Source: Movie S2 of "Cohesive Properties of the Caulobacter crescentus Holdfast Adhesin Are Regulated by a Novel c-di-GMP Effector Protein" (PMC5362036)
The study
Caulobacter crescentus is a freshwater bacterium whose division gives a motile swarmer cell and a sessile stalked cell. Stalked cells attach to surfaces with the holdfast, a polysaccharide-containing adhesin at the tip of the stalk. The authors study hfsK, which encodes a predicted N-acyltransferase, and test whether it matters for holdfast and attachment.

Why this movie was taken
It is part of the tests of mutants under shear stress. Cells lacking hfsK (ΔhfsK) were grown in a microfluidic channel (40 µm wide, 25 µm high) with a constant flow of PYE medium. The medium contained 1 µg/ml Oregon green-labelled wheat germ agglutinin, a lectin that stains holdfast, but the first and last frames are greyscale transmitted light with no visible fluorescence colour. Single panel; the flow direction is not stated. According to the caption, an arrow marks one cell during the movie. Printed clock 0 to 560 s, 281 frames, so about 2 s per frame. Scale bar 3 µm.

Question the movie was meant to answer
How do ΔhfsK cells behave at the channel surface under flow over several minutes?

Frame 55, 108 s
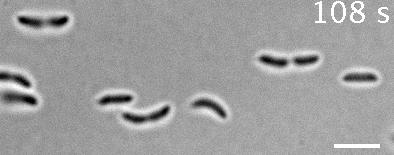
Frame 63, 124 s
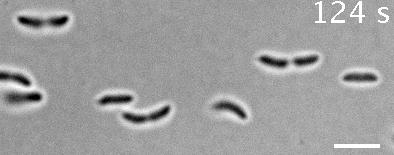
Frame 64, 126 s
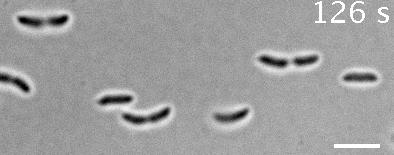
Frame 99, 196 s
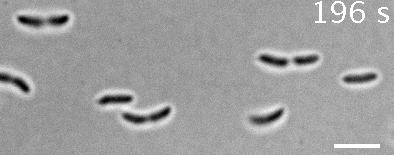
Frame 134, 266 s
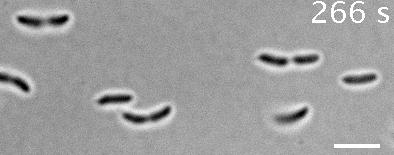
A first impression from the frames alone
Both lost cells straighten and fade in their upstream half for about 15-20 s before vanishing. Seen: the upstream cell straightens and its upstream half blurs from about 108 s, and it is gone at 126 s. The creeper does the same from about 304 s and is gone at 326 s. Just before loss both look alike, with a dark downstream tip and a pale upstream half. The steadily held cells do not reach this state. Inference: the body probably rolls its curvature edge-on and tilts, which could mean the last close contact with the wall has gone and the whole load sits on the polar tether. That would be a visible precursor of release. Caution: the creeper also looked pale or straight earlier (32-52 s, 74-76 s) without release, so the posture is not sufficient.

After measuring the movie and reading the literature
Drifting mutant bacteria tilt while hanging in flow
Two drifting mutant bacteria did look straight with a pale, out-of-focus upstream end just before the flow took them, but one cell in a companion movie held that look for 50 s on a long glue filament and another cell left without it, so it is not shown to be a 15-20 s warning of release.

Caulobacter cells lacking HfsK make a holdfast that pulls out into threads under flow. The first reader saw two drifting cells straighten and pale at the upstream end before being swept off, and suggested a visible warning of release.

What is untested comes first: no z-stack shows which end lifts, movie 2 has no visible fluorescence to show filaments, and four losses in two movies cannot measure release risk.

The posture is real. In the creeper the upstream/downstream contrast falls from 0.9-1.0 to 0.44 and the bowing from about 5 px to almost none; an independent sharpness ratio falls from 0.87 to 0.42. The upstream cell ends at 0.70 and straightens in its last 8 s. Held cells stay equally sharp, so focus drift is out.

The timing and generality are not as described. The pale look is present in 2 of 3 lost cells; the arrowed daughter leaves at 458 s without it. The creeper is pale from about 150 s, 170 s before loss, and only the straightening fits the last 12-16 s. The upstream cell is clipped until 110 s, so its onset is unknown. The creeper also faded at 32-44 s, crossing a neighbour, and recovered.

In Movie S3 the arrowed cell has the same look, unchanged at 0.60-0.66, for all 50 s before loss. As it vanishes, a streak upstream disappears and material condenses roughly 13 µm away, so that cell hung on a long filament. A second S3 cell, clipped by the edge, keeps the look for 90 s without release.

I read the posture as that of a dangling cell with little wall contact (about 60%). My simpler version, that tilt tracks tether length, did not hold up: the creeper moved 4.0 µm at 78-124 s and 3.2 µm at 150-265 s with almost no added fade, and the S1 cell travelled about 16 µm nearly flat. So something besides distance, perhaps lost wall contact or a disturbance by the passing cell at 126 s, sets the tilt. That leaves the precursor idea open at about 20%.

The source paper reports dangling before rupture and recoil; the passages and the figures of flow experiments that I opened (Figs 2C, 5E) give no tilt or fading. The same mutant's tilt was later measured during pilus-driven standing, and a Shewanella study speculates about an imbalance just before detachment.

Verdict: a true posture of dangling cells, ordinary in kind. As a 15-20 s precursor it is not shown: 0 of 1 in S3, 1 of 3 here for the strong form.

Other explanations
(a) True precursor: the last wall contact is lost, the tether takes all load, release follows. For: sagitta collapses in the last 8 s (upstream cell) and about 12 s (creeper); the creeper's strongest fade comes last; distance alone does not explain the fade. Against: S3 dangling cell unchanged for 50 s, reversal at 32-44 s, one loss without it. About 20%.
(b) Pilus-driven standing up, known in ΔhfsK swarmer cells (PMC6581867). Same mutant, but there standing up follows upstream steps; these cells only drift downstream and projected length falls only from 35 to 32 px. About 10%.
(c) Contact with neighbours or debris. Plausible for the creeper at 32-44 s and the upstream cell beside its neighbour; not for the isolated creeper at the end. The creeper also flips its curvature in frame 64, the frame in which the upstream cell is lost, so a passing cell may have disturbed it. About 10%.
(d) Focus drift or display artefact: excluded by stable held cells.

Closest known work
Nearest: PMC5362036 (source, passages and figures opened): same cells, dangling before rupture reported; no tilt or release risk.
PMC6581867 (passages opened): same mutant in flow, tilt measured from cell outline, standing up by pilus retraction. Differs: active upstream steps; no link to release in the passages read.
PMC11621503 (passages opened): Shewanella, over 20,000 cells; speculates on a 'slight imbalance' just before detachment from in-plane angles. Same idea, other species.
PMC3683016 (passages opened): E. coli displaced on stretching pili in flow; no tilt precursor in passages read.
PMC6787227 (passages opened): model of piliated rods in shear, tilt mostly 5-10 degrees; no precursor in passages read.
PMC4256016: search entry only, not opened.
Left as new: only the description of the pale, tilted look of dangling ΔhfsK cells.

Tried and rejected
Focus drift or bleaching: rejected. Threshold artefact: ratio stable at 15-40, though 60 gives 0.54 in the last frame. Column-based measure replaced by a principal-axis profile because sloped cells biased it. S1 contrast ratio saturated, replaced by flank sharpness. Fade tracks tether length: my first reading, narrowed because rho is near zero in two stretches and S1 stays nearly flat. Onset at 108 s for the upstream cell: undatable. Acceleration before release: none, creeper slows to 0.16 px/s. Tilt angle not claimed.

